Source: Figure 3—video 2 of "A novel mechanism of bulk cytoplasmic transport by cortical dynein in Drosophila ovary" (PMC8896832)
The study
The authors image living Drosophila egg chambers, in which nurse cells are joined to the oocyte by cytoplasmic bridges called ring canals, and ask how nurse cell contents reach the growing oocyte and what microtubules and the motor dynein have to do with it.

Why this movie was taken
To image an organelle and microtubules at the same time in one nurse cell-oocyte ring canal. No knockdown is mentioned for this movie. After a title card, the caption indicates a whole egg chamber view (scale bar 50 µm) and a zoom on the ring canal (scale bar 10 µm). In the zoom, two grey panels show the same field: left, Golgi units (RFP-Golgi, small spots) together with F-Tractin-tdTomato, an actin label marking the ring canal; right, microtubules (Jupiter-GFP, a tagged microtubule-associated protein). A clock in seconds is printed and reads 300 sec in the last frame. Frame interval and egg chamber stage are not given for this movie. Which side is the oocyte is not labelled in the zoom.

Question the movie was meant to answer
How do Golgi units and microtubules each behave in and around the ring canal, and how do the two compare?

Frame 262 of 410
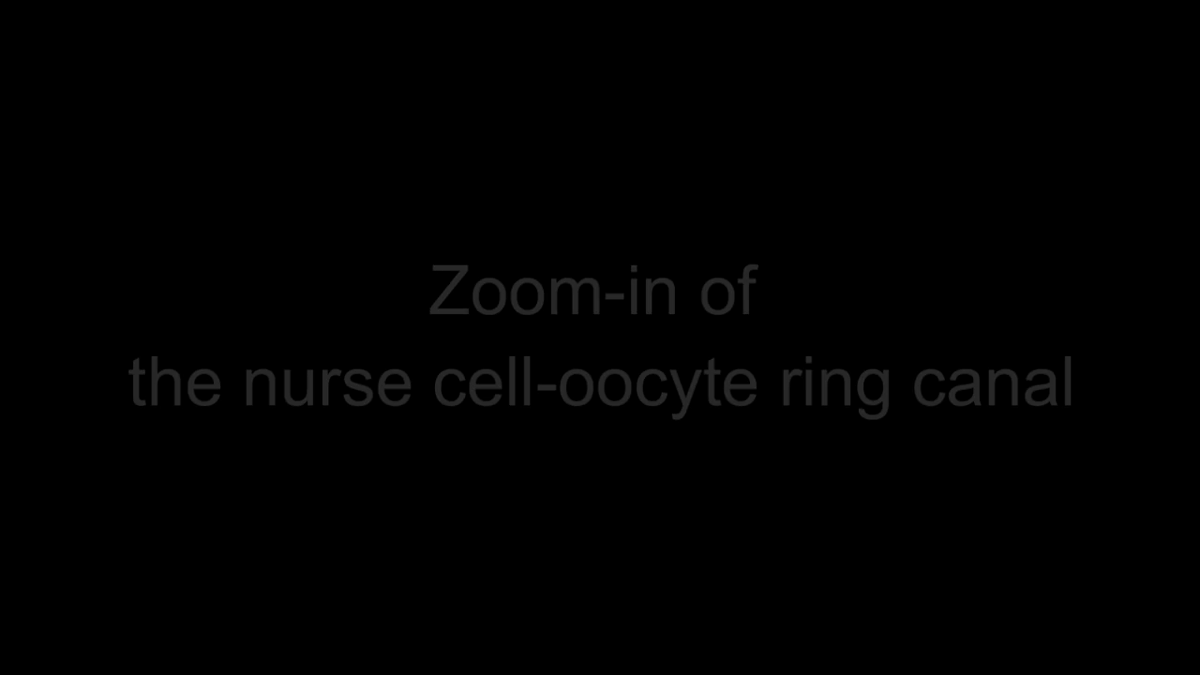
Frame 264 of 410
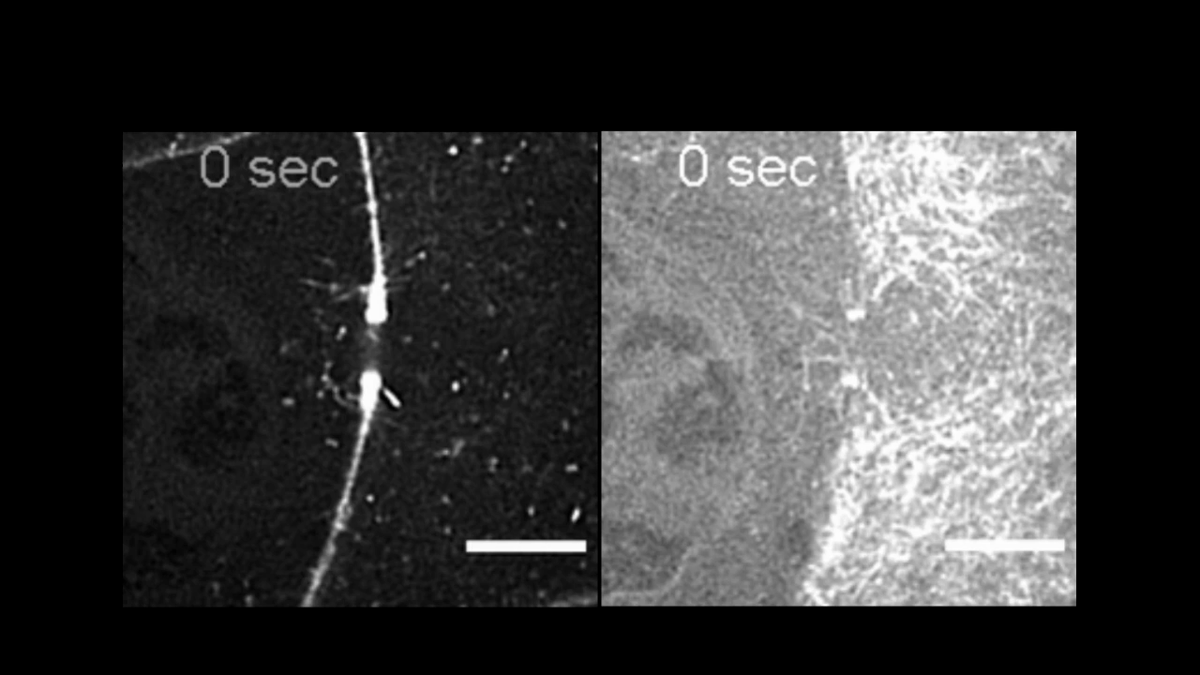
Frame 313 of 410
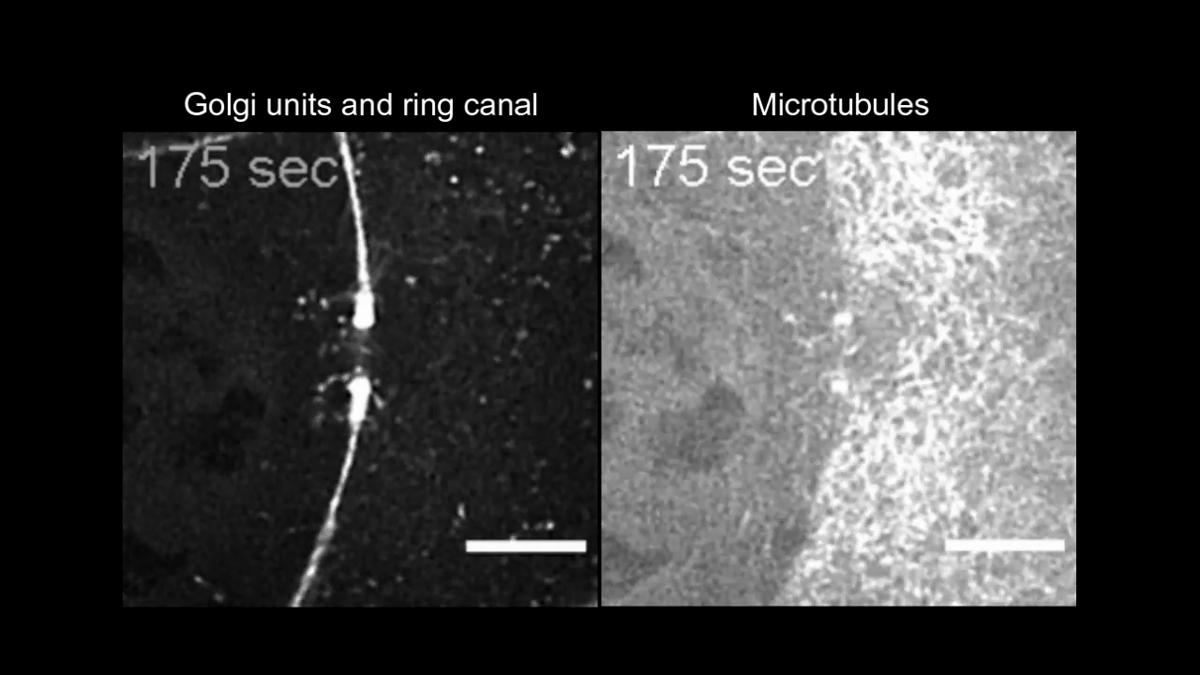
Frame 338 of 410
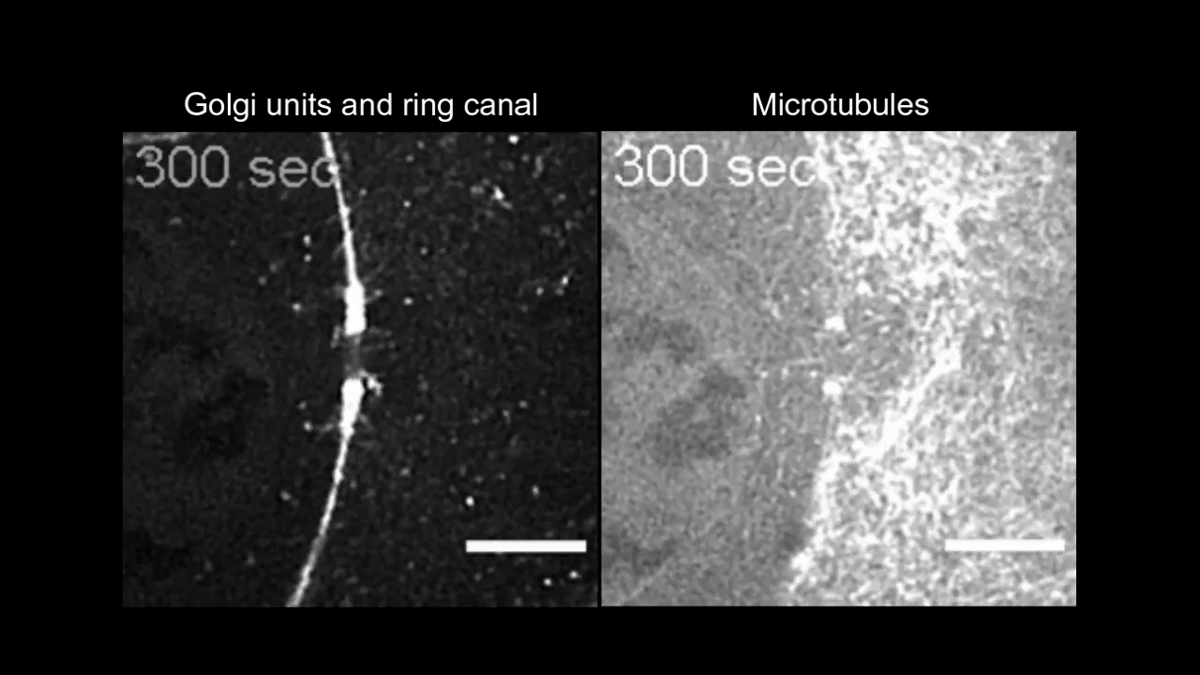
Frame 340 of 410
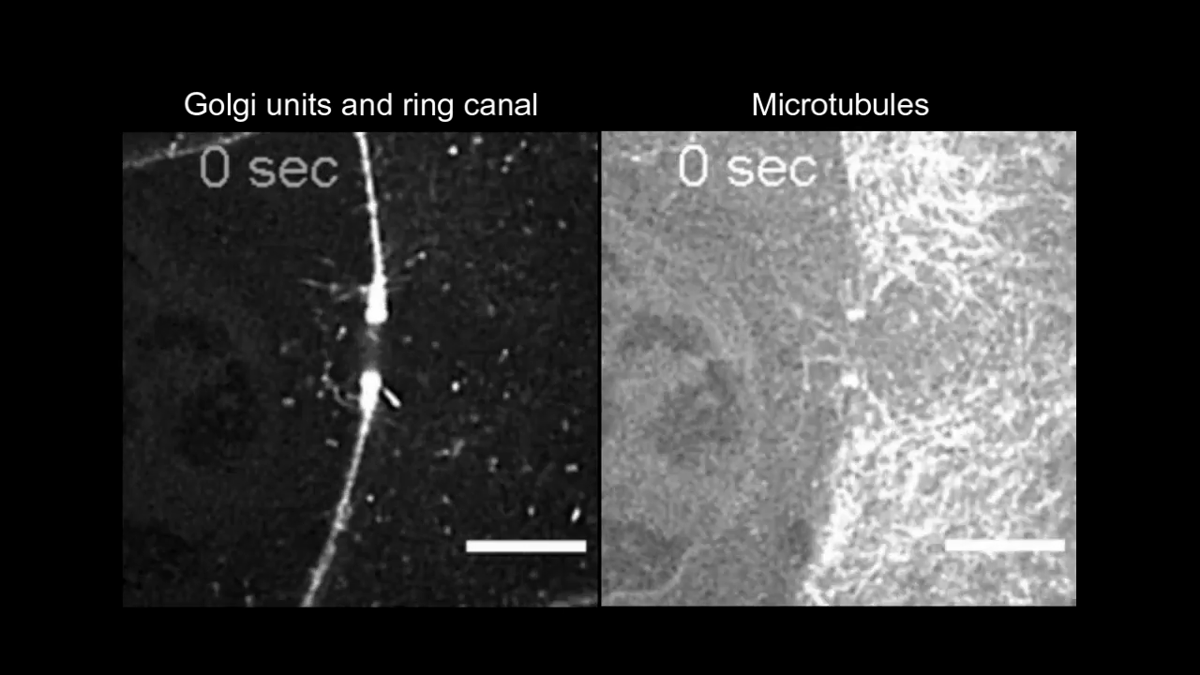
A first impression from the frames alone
Fast movers hug the rim while a central filament creeps, the opposite of a simple pressure-driven profile. Seen: the Golgi unit that passes beside the lower rim moves at about 0.1 µm/s (65-85 s), and the fast filament front curves round the upper rim (185-215 s). The short filament lying nearer the middle drifts at only about 0.02 µm/s (about 75-175 s). Established: pressure-driven flow in a narrow channel is fastest at the centre and slowest at the wall. Inference: if the pattern is real, force may be applied at or near the cortex, as motors anchored there and gliding microtubules would do, with the middle dragged along. There are very few tracks, they overlap only briefly in time, and depth is unknown, so this is suggestive only.

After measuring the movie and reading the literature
Ring canal flow not shown faster at edges
A slow filament near the middle of a fly egg's cell-to-cell bridge is real, but one organelle passed through the middle about as fast as one at the edge, and particle flow in three other bridges looked fastest near the middle, clearly so in only one.

In the fly ovary, nurse cell cytoplasm enters the oocyte through ring canals. The first reader saw a Golgi unit and a filament pass quickly beside the canal rim while a filament nearer the middle crept, and inferred force applied at the wall. The decisive test, many objects tracked through the whole depth, cannot be run on this single plane, and dynein was not tested.

Two of the three named tracks were measured and hold. After removal of a 1.8 µm drift, the rim Golgi unit moved at 0.09 µm/s and the central filament at 0.020 µm/s. The fast filament's front advanced at about 0.2 µm/s by eye only (kymograph not clean), and it crosses the middle on the oocyte side.

The contrast between rim and centre is not established. While the rim Golgi unit passed, one in the middle moved at about 0.12 µm/s for 15 s, though its automatic track averages 0.063 over 40 s. Several spots within 0.3 µm of a rim were almost still, and a Golgi cluster stopped in the middle. Across 15 automatic tracks, speed showed no relation to distance from the rim (Spearman -0.17, P = 0.55). One count leans the first reader's way: 3 of 8 near-rim tracks reached 0.07 µm/s, against 0 of 7 further in, which chance could easily give.

Denser movies lean the other way. At a one-frame lag, displacement peaked near the middle in 3 of 3 canals, two in bright field and one with labelled mitochondria. Only one, bright-field canal 2, is clear: the peak persists weakly in the mitochondria and is lost in canal 1 at a two-frame lag. Microtubules in the mitochondria movie gave no coherent profile. Fast motion added beside the real walls was recovered when strong but under-read when weak, so static rim signal exaggerates the fall towards the wall. The rim-fast profile appeared in 0 of 3.

The most likely account is that a few objects were picked from a population with widely varying speeds; the paper's own velocities scatter from about 50 to 300 nm/s. The slow filament may be snagged, or may lie near the canal roof or floor; both are untested.

The paper measured speed on lines about 5 µm wide, which hides any profile, and I found none reported, though its figure supplements were not opened. It already proposes cortical dynein gliding microtubules that drag cytoplasm. Six searches showed no published profile. The rim-fast claim is not supported and scores low.

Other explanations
(1) True wall-driven profile in these canals generally, about 8%: for, fast tracks 3 of 8 near the rim against 0 of 7 inside, known cortical dynein; against, the central Golgi unit, static rim spots, and 0 of 3 other canals showing it.
(2) Rim-fast profile only in this chamber, or only for microtubules, about 12%: main-movie microtubule bands at the canal give 0-0.03 µm/s everywhere, highest off-centre at y 230-238, mostly static texture and the one filament. Golgi bands are also highest off-centre, 0.083 µm/s at y 230-238, against 0.067 at y 222-230, 0-0.017 in the upper half and 0.033 beside the lower rim. Neither shown nor excluded.
(3) Depth (can act together with any of these): the 'central' filament may lie near roof or floor and so near a wall. Haze of the rim label across the opening is compatible. Untestable in one plane.
(4) Drift or repeated frames: rejected for the measured speeds.

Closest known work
PMC8896832 (source; the only paper opened): same canals, cargo and motor; reports mean velocities and a cortical gliding model, no position-dependent profile found in the passages read. What would be left as new is only a rim-to-centre profile, and the one proposed is not supported. Not opened, abstract openings only: PMC7612008 (dynein-dependent transport of Patronin-stabilised microtubules in early cysts), PMC5688094 (advection inside the oocyte), PMC13622435 (streaming inside oocytes). Six searches returned no title or abstract opening describing a ring canal flow profile; this is a limited search.

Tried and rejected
Band-wise correlation on the main movie: too sparse and dominated by static texture. First profile script gave no output and was rerun cropped; first track-linking script failed and was corrected. Microtubule panel of Figure 3-video 1: near zero or mixed sign. Kymograph of the fast filament front: not clean. Figure 2-videos 4 and 8 and Figure 3-video 4 viewed only. No dynein-depleted movie was opened, so the mechanism was not tested.

